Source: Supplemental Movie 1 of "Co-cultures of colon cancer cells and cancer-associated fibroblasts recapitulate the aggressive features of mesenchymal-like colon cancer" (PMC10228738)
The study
The authors grow human colon cancer organoids together with immortalized cancer-associated fibroblasts (CAFs) from colorectal liver metastases, in serum-free medium, to study how the two cell types affect each other.

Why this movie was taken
It is part of the basic description of the co-culture. Small P19bT organoids (green: membrane Lck-GFP and nuclear H2B-mNeon) were embedded in a 20 µl droplet of Matrigel plus collagen-I; LCAF5 CAFs (magenta: CellBrite Red dye) were added in suspension to the surrounding medium. No drug treatment. Live imaging on a Leica SP8, one frame per hour, during the night from day 2 to day 3 of co-culture; maximum projection of Z positions 4 to 7, with a grey transmitted-light-like background. Left panel: tiled overview of the droplet; right panel: enlargement of the white-boxed region at its lower edge. Printed clock 0 to 15 hrs; no scale bar is visible.

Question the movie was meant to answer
What do the CAFs and the organoids do over this night, in position, shape and relation to each other and to the droplet?

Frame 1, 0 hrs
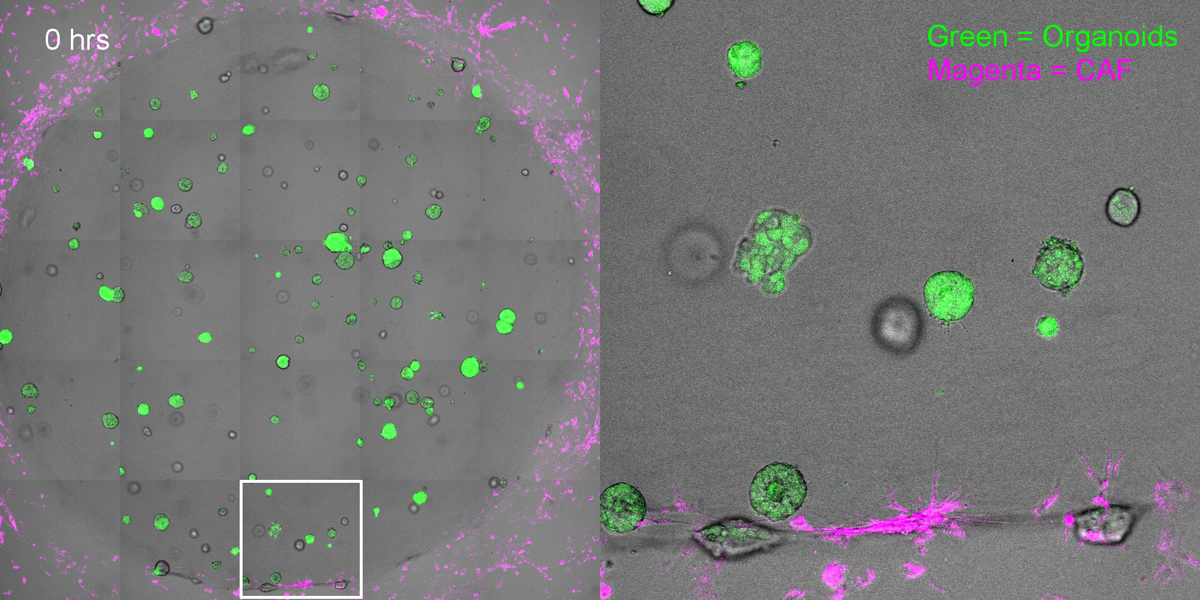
The system is a small model of tumour and stroma. Colon cancer organoids sit inside a Matrigel and collagen-I droplet, and liver-metastasis fibroblasts (CAFs) were added outside it, so any contact requires the CAFs to reach and enter the gel or to pull the gel toward themselves. In other collagen systems, fibroblasts grip fibres through integrins, pull with actomyosin, and align and compact the matrix; they also secrete factors and proteases. The movie asks which of these behaviours appear overnight.

By this point, day 2, the CAFs have attached and spread around the droplet, densest along its upper and lateral rim, while its interior is almost free of CellBrite signal. Most organoids are separate, compact spheres, as expected of epithelium growing in soft matrix; one is looser and lobed, and Lck-GFP/H2B-mNeon brightness varies between them. Several round bodies lack clear reporter signal, some because they are out of focus.

At the lower edge, CAFs have gathered into an elongated bundle with thin protrusions, several pointing into the gel. The bundle lies along a dark line joining two angular, stretched bodies, at least one with faint organoid signal. This suggests the matrix there is already under tension and deforming the organoids, although a single frame cannot show pulling.

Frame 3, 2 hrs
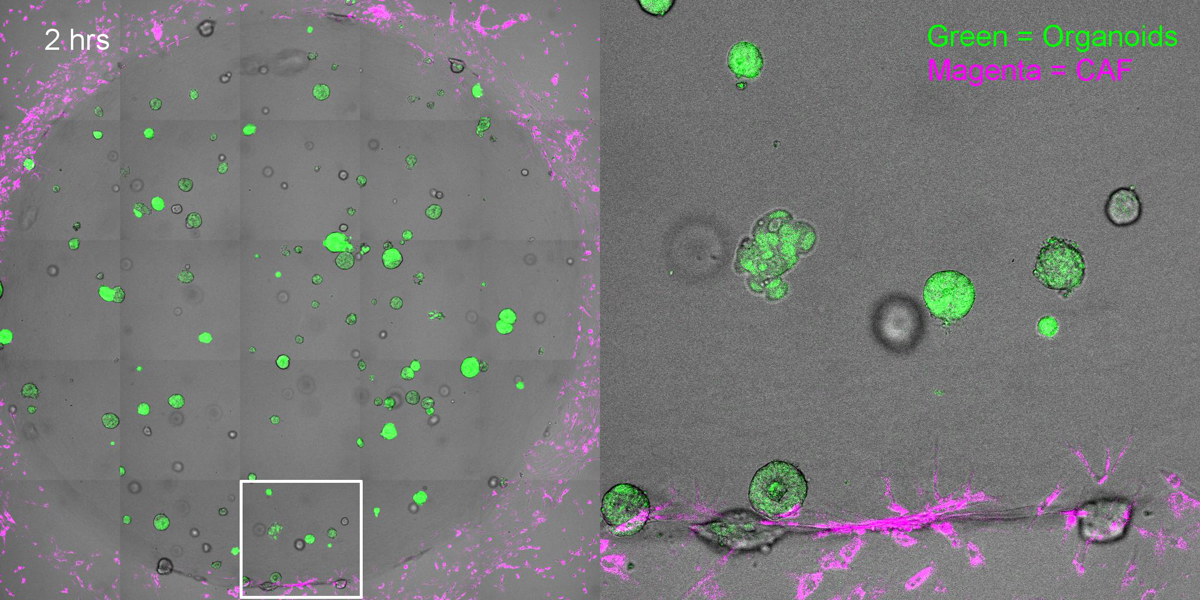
The CAFs along the lower edge are probing the matrix and rearranging, but have not yet moved far into the droplet. From the bundle, one CAF sends a thin process straight into the gel; it lengthens mostly in the first hour and then holds. Above the right-hand angular body, a CAF with a forked front separates from the signal on that body while keeping its long branches in the gel. Such thin, branched processes are typical of fibroblasts gripping a 3D fibrous matrix, probably through integrins and actin. Outside the edge, more CAFs appear spread and elongated, and CellBrite signal now overlaps the lower side of the leftmost organoid, although a projection cannot prove contact.

The right-hand body becomes shorter along the edge and blockier, so local forces there may be shifting. Sharply focused interior organoids stay in place, but blurred bodies near the droplet's rim shift inward by about 0.4% of its radius, a faint hint that the gel is being drawn in at other depths. The lobed organoid loosens further into distinct lobes without any CAF nearby, so direct contact is not needed for that change.

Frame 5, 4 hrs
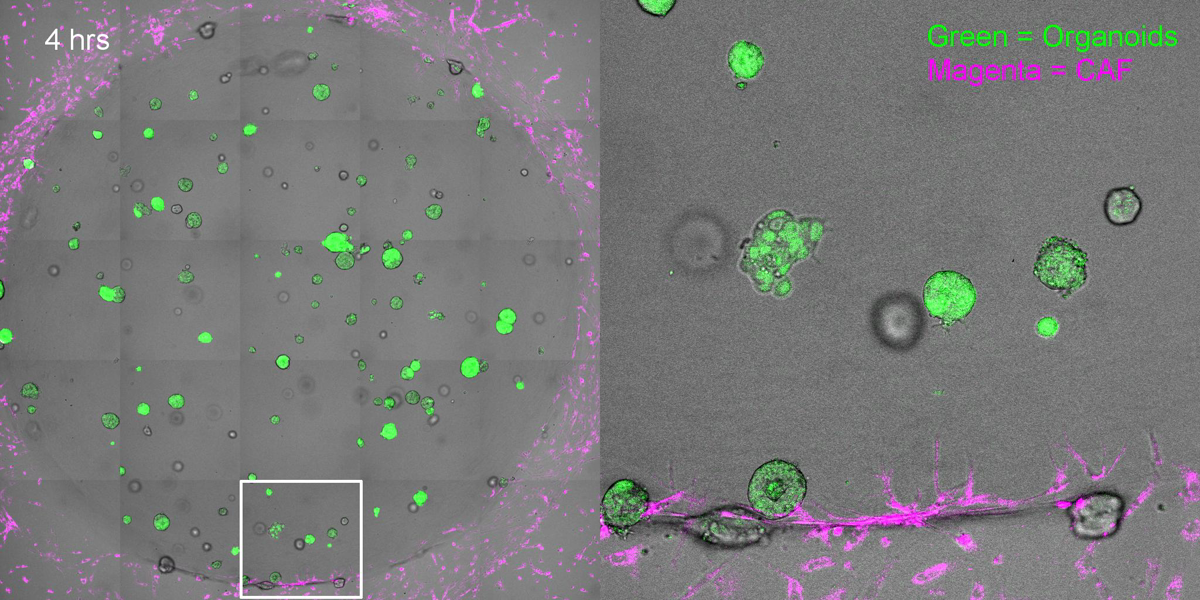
The CAFs are using the droplet edge as a track while keeping a hold on the gel. The compact bundle draws out into a longer, thinner strand, and its CellBrite signal now runs almost continuously to the right-hand angular body. One CAF slides leftward across the top of the left stretched body, and another lengthens beneath the neighbouring ring-shaped organoid. Aligned, tense collagen probably guides this movement, though the edge itself also creeps inward. Processes into the gel persist: the long straight one holds its length, while its neighbour develops a forked tip.

The CAF over the leftmost organoid pulls mostly off it and stretches into the gel. By 4 hrs that organoid starts to shed small round bodies from its outer side, probably extruded or dying cells.

In the lobed organoid, a cell at the margin, recognisable by its single H2B-bright nucleus, pushes out a spiky front from 3 hrs, and another interior organoid becomes rougher. With no CAF nearby, epithelial motility is likely, possibly influenced by secreted factors. Focused interior organoids hold position, but blurred bodies near the rim keep drifting toward the droplet's centre.

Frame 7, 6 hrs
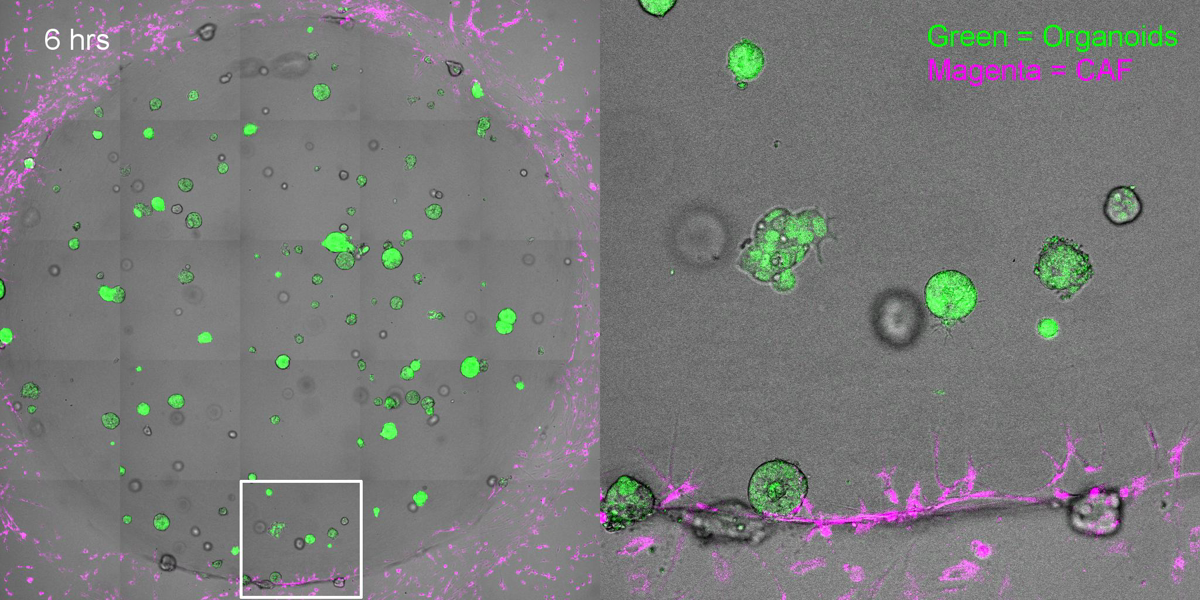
The CAFs at the lower edge are shifting from running along the aligned matrix to turning into the gel, though they stay close to the boundary. Several cell bodies now stand on the inner side of the strand, not only their processes. Near the right-hand angular body, one CAF climbs from the strand and branches beside the forked cell. Farther right, another becomes elongated and polarised toward the droplet interior. The long straight process barely changes length, so it may be serving as an anchor or probe. Beyond the right-hand body, a thin CellBrite-positive strand now continues along the edge.

The left stretched body is breaking down: its reporter signal falls to a small fraction of its 4-hr area and its outer side turns granular, with round bodies at its margin. Cell death or shedding is likely, although defocus may contribute. The leftmost organoid also keeps shedding.

Away from the CAFs, the leading cell of the lobed organoid keeps its fine spikes, and a round organoid lengthens the spikes at its lower pole, probably actin-based protrusions. The strand and the ring-shaped organoid have shifted inward since the start while focused interior organoids have not, so strain at this depth stays near the rim.

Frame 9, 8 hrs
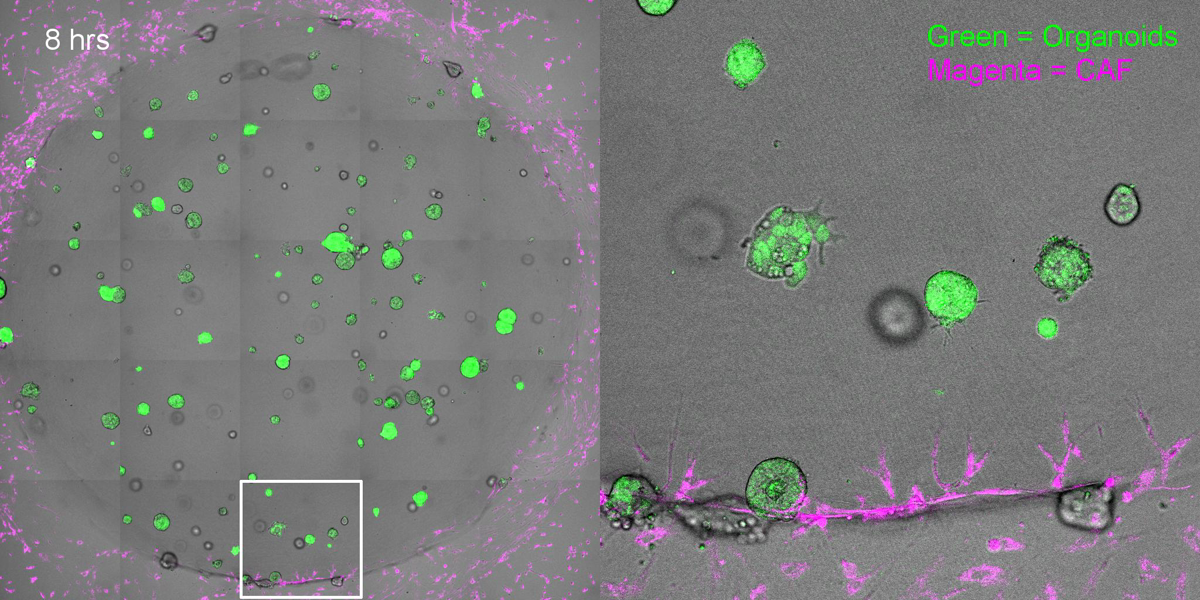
The CAFs are now committing more of their bodies to the gel, each polarising toward the droplet interior. Along the middle of the strand, one CAF gathers into a spindle and sends a long thin process inward, while the branched CAF beside the straight process stretches deeper with a forked front. Another forms a Y beside the right-hand angular body, its foot still at the strand. This resembles mesenchymal invasion, with branches gripping fibres before the body follows.

The right-hand body moves toward the strand's middle and inward together with the edge line. Around the whole droplet, blurred bodies near the rim have by now moved about 1.4% of its radius toward the centre, while sharply focused organoids have not. The focused planes include CAFs spread outside the droplet, probably on the plate, so the still organoids probably sit near the anchored base while higher gel layers are drawn in.

In the lobed organoid, the spiky leading cell is drawn out on a narrowing neck while the main body rounds up and smooths. This looks like one epithelial cell leaving a re-compacting group, without CAF contact. The round organoid keeps its lower spikes and lengthens one on its side.

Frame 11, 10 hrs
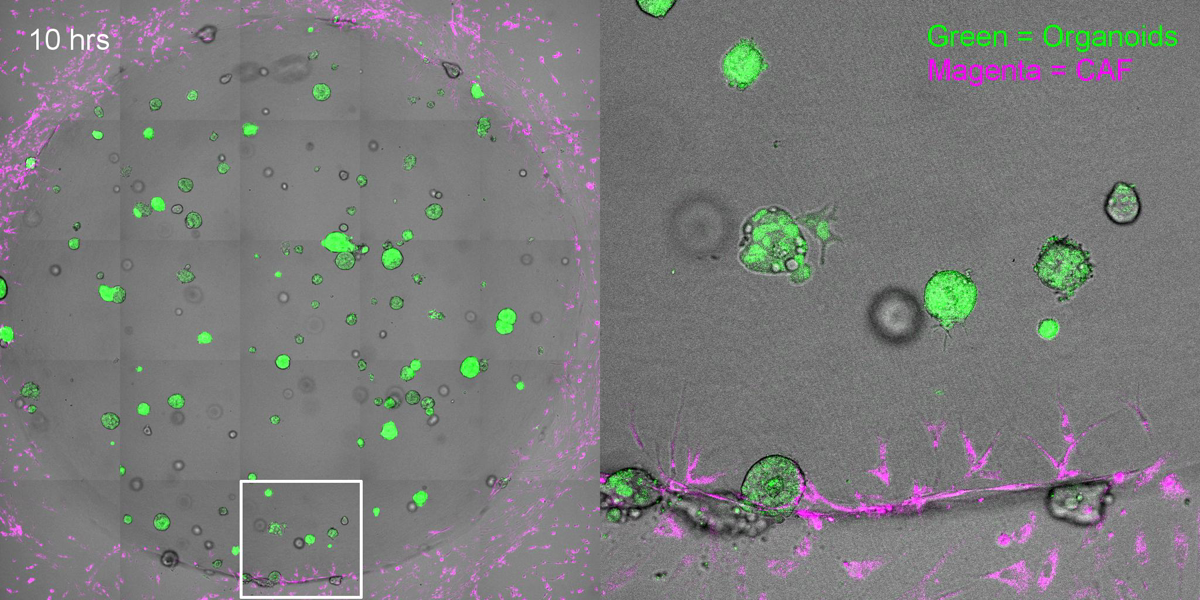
Several CAFs have now crossed from probing to invasion: whole cell bodies have left the edge strand and lie in the gel. The long straight process, joined near the strand by a thin curved base, holds a cell body within the first hour; that cell then sits deeper with a forked front and no clear link back. So this process led migration rather than acting only as an anchor. The neighbouring spindle and the branched CAF, now a V-shaped pair, also come free, whereas the Y-shaped group beside the right-hand body keeps its foot at the strand. Myosin II contractility is known to retract the rear of cells in 3D matrix (PMC6863396) and probably acts here.

The edge keeps moving inward. The leftmost organoid becomes almond-shaped, its point on the strand, while it sheds more reporter-positive fragments and its signal concentrates in a few bright clumps, so it is probably losing cells as well as being pulled. A CAF also stretches between the strand and the ring-shaped organoid's flank.

Away from CAFs, the lobed organoid's departing cell, now star-shaped, hangs on by a fine point, suggesting loosened cell-cell adhesion. The round organoid loses its side spike but keeps its lower ones.

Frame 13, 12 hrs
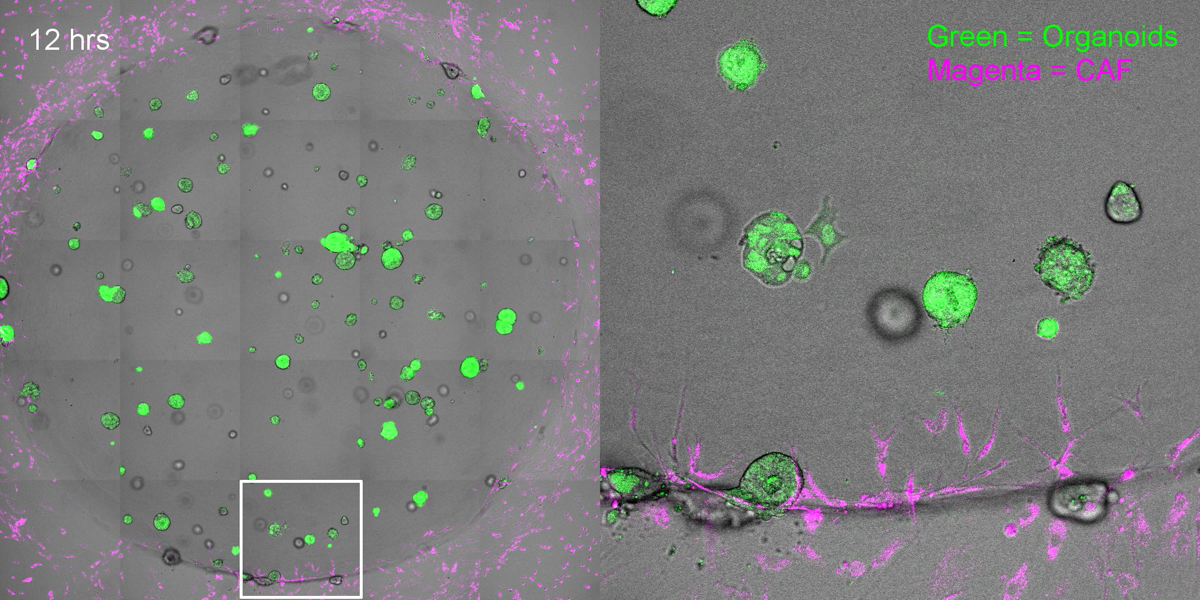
The CAFs are draining from the edge strand into the gel, and invasion is now spread along much of the right half of this edge. The V-shaped pair resolves into two separate inward-pointing spindles, and another CAF angles off the strand, leaving its CellBrite signal thinner and broken toward the right-hand body. Above that body, the leading CAF stretches deeper behind a long fine tip while a cell at its base keeps its foot on the strand. Most invaders lengthen more than they travel, suggesting that they extend and grip before pulling the rear forward.

The right-hand body rounds its corners without clearly moving, perhaps as local pulling eases. The ring-shaped organoid draws out a reporter-positive tongue along the strand, over the broken-down stretched body, so it is being pulled there or its own cells are spreading along the matrix.

The lobed organoid's departing cell shows a clear gap at 11 hrs, then touches the parent again through a pointed arm at 12 hrs, so its contact breaks and re-forms. The round organoid's lower spikes shorten. Focused interior organoids still hold position, while blurred bodies near the rim have moved about 2% of the droplet's radius inward: compaction is modest and depth-dependent, not absent.

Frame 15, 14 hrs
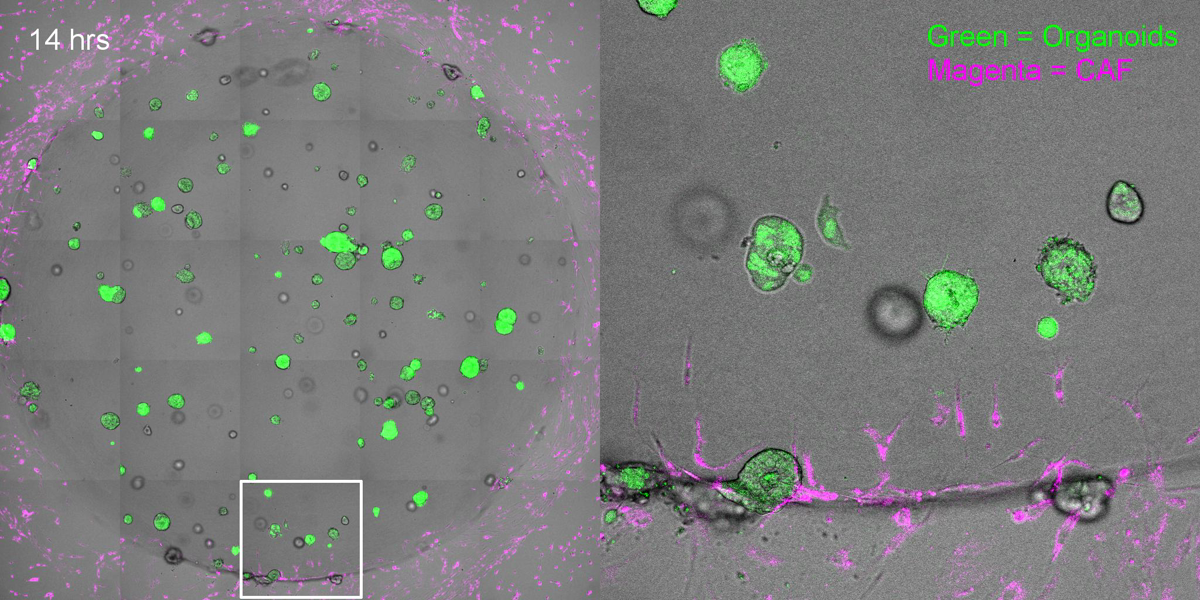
Individual CAFs are now finishing the migration cycle: the rear lets go and the whole cell travels into the gel. At the left of the enlarged edge, a CAF that had only reached inward from the strand breaks free within the first hour and keeps advancing behind a fine tip; its thinner neighbour also separates. Above the right-hand body, the leading CAF stays stretched at first, then shortens into a compact spindle clear of the strand, fitting late actomyosin-driven rear retraction. Others remain on the strand, so entry is cell by cell.

The right-hand body turns lobed and wrinkled as CellBrite signal overlaps it again; renewed traction or loss of cells could explain this. A curved CAF stretches a long process to the ring-shaped organoid's upper flank, although a projection cannot prove contact.

Without CAFs nearby, the lobed organoid becomes smoother and oval, while its departed cell withdraws the arm and lies apart, first as an upright spindle, then with a trailing tail, suggesting polarised epithelial motility. The round organoid grows thin spikes on its upper side, where it had none before. The droplet's rim continues its slow inward creep, while focused interior organoids stay put.

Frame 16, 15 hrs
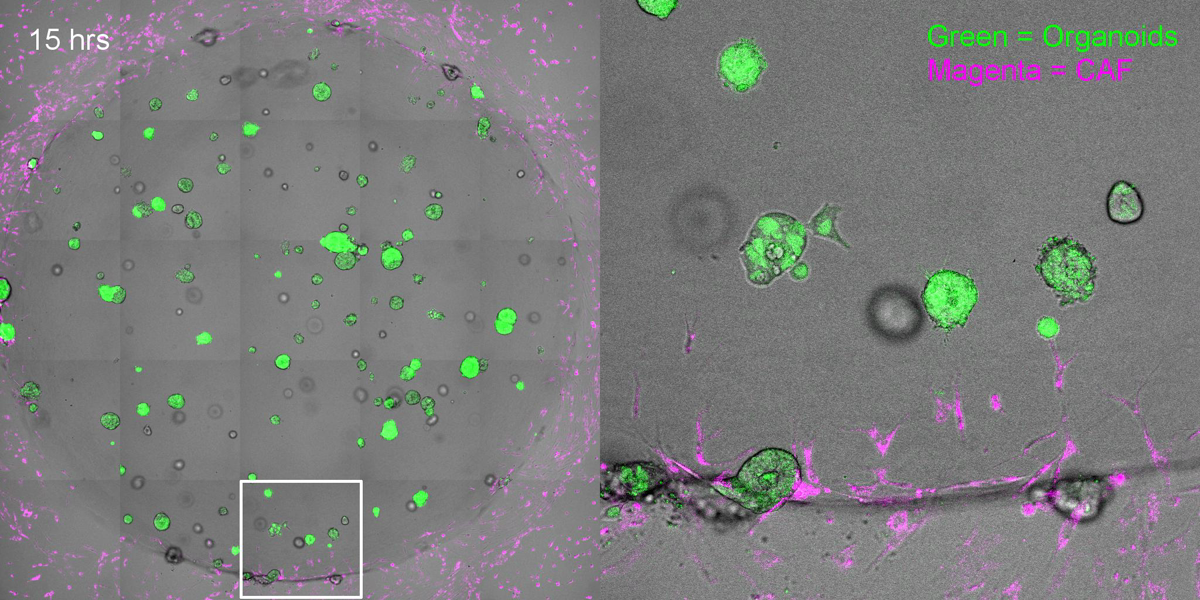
By the end of the night, CAF invasion has come within reach of the epithelium. The leading CAF above the right-hand body sends out a forked front while its body advances only slightly, and one branch now ends at the lower edge of a small round organoid. This could be first contact or a chance meeting along a fibre; the projection cannot tell. A neighbouring CAF does the opposite, losing its long tip and shortening as its body moves inward, so the invaders cycle between extension and contraction out of step. Behind them, another CAF climbs off the right-hand body into the gel as a triangular cell.

Away from CAFs, the lobed organoid becomes angular again, and its departed cell turns triangular and points an arm back, almost touching. Loss of contact is therefore repeated and possibly reversible rather than a clean escape.

Over the whole night, focused interior organoids held position, but the droplet did tighten. The edge strand moved inward by about half the ring-shaped organoid's diameter, and other stretches of rim by up to 6 to 7% of the droplet's radius. Sustained CAF traction is the likely cause, although the gel could also shrink by itself.

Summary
The system models tumour and stroma: colon cancer organoids sit in a Matrigel and collagen-I droplet, and the CAFs must enter from the surrounding medium. At 0 hrs the CAFs ring the droplet, with a bundle along a dark, probably tense line at its lower edge. By 4 hrs this bundle has drawn into a strand, while thin processes probe the gel. From 6 to 8 hrs cell bodies turn inward. By 10 hrs whole CAFs have left the strand, and by 12 hrs spindles populate the nearby gel. At 15 hrs a branch of one CAF ends at a small organoid. Integrin grip and actomyosin retraction, known from other cells in 3D matrix (PMC6863396 for the rear), probably drive this cycle.

Meanwhile the rim creeps inward all night, by about 2% of the droplet's radius at the enlarged edge and up to 6 to 7% elsewhere. Edge organoids suffer most: the left stretched body loses its reporter signal by 6 hrs, the leftmost organoid sheds fragments and flattens, and the ring-shaped one becomes a teardrop. Focused interior organoids keep their positions; several enlarge and grow spikes, and the lobed one releases a single cell.

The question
The CAFs collect at the droplet boundary, align along it, then elongate and enter the gel individually (enlargement, 4 to 15 hrs). They remain concentrated near the rim, and the droplet's centre stays almost free of CellBrite signal. Organoids at the edge are reshaped or break down beside CAFs, while interior ones become spikier or rougher without visible contact. The droplet tightens modestly.

The movie answers clearly for CAF position and shape, but only partly for their relation to organoids. The projection cannot prove contact (15 hrs), and without a CAF-free control neither droplet tightening, organoid damage nor spiking can be assigned to CAFs. Only one edge region is enlarged.

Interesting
First, tightening seems to depend on depth. Blurred bodies all round the droplet move toward its centre, more so near the rim, while most focused organoids away from the rim stay still. Probably the base is held by the plate and higher layers are drawn in. The pattern is clear, but depth is inferred from focus, and a change in the light path could shift blurred images. A full-depth stack with beads, with and without CAFs or a myosin inhibitor, would tell.

Second, a single cell with one H2B-bright nucleus leaves the lobed organoid: spiky from 3 hrs, on a neck at 8 hrs, separate at 11 hrs, touching at 12, apart at 13 to 14 and reaching back at 15. I am confident of this sequence in the imaged planes; a link may lie outside them. An E-cadherin reporter and full-depth imaging would test whether adhesion is lost and regained.

Third, interior organoids far from labelled CAFs change. The round one has short spikes at 0 hrs, lengthens them by 6 to 8 hrs and adds upper ones by 13 hrs; the uppermost turns fuzzy from about 6 hrs. Their projected areas grow by about 23% and 56%, whereas the small round organoid barely changes. CAF factors could contribute, but collagen or culture time could suffice. Test organoids alone, with CAF-conditioned medium, and with receptor inhibitors.

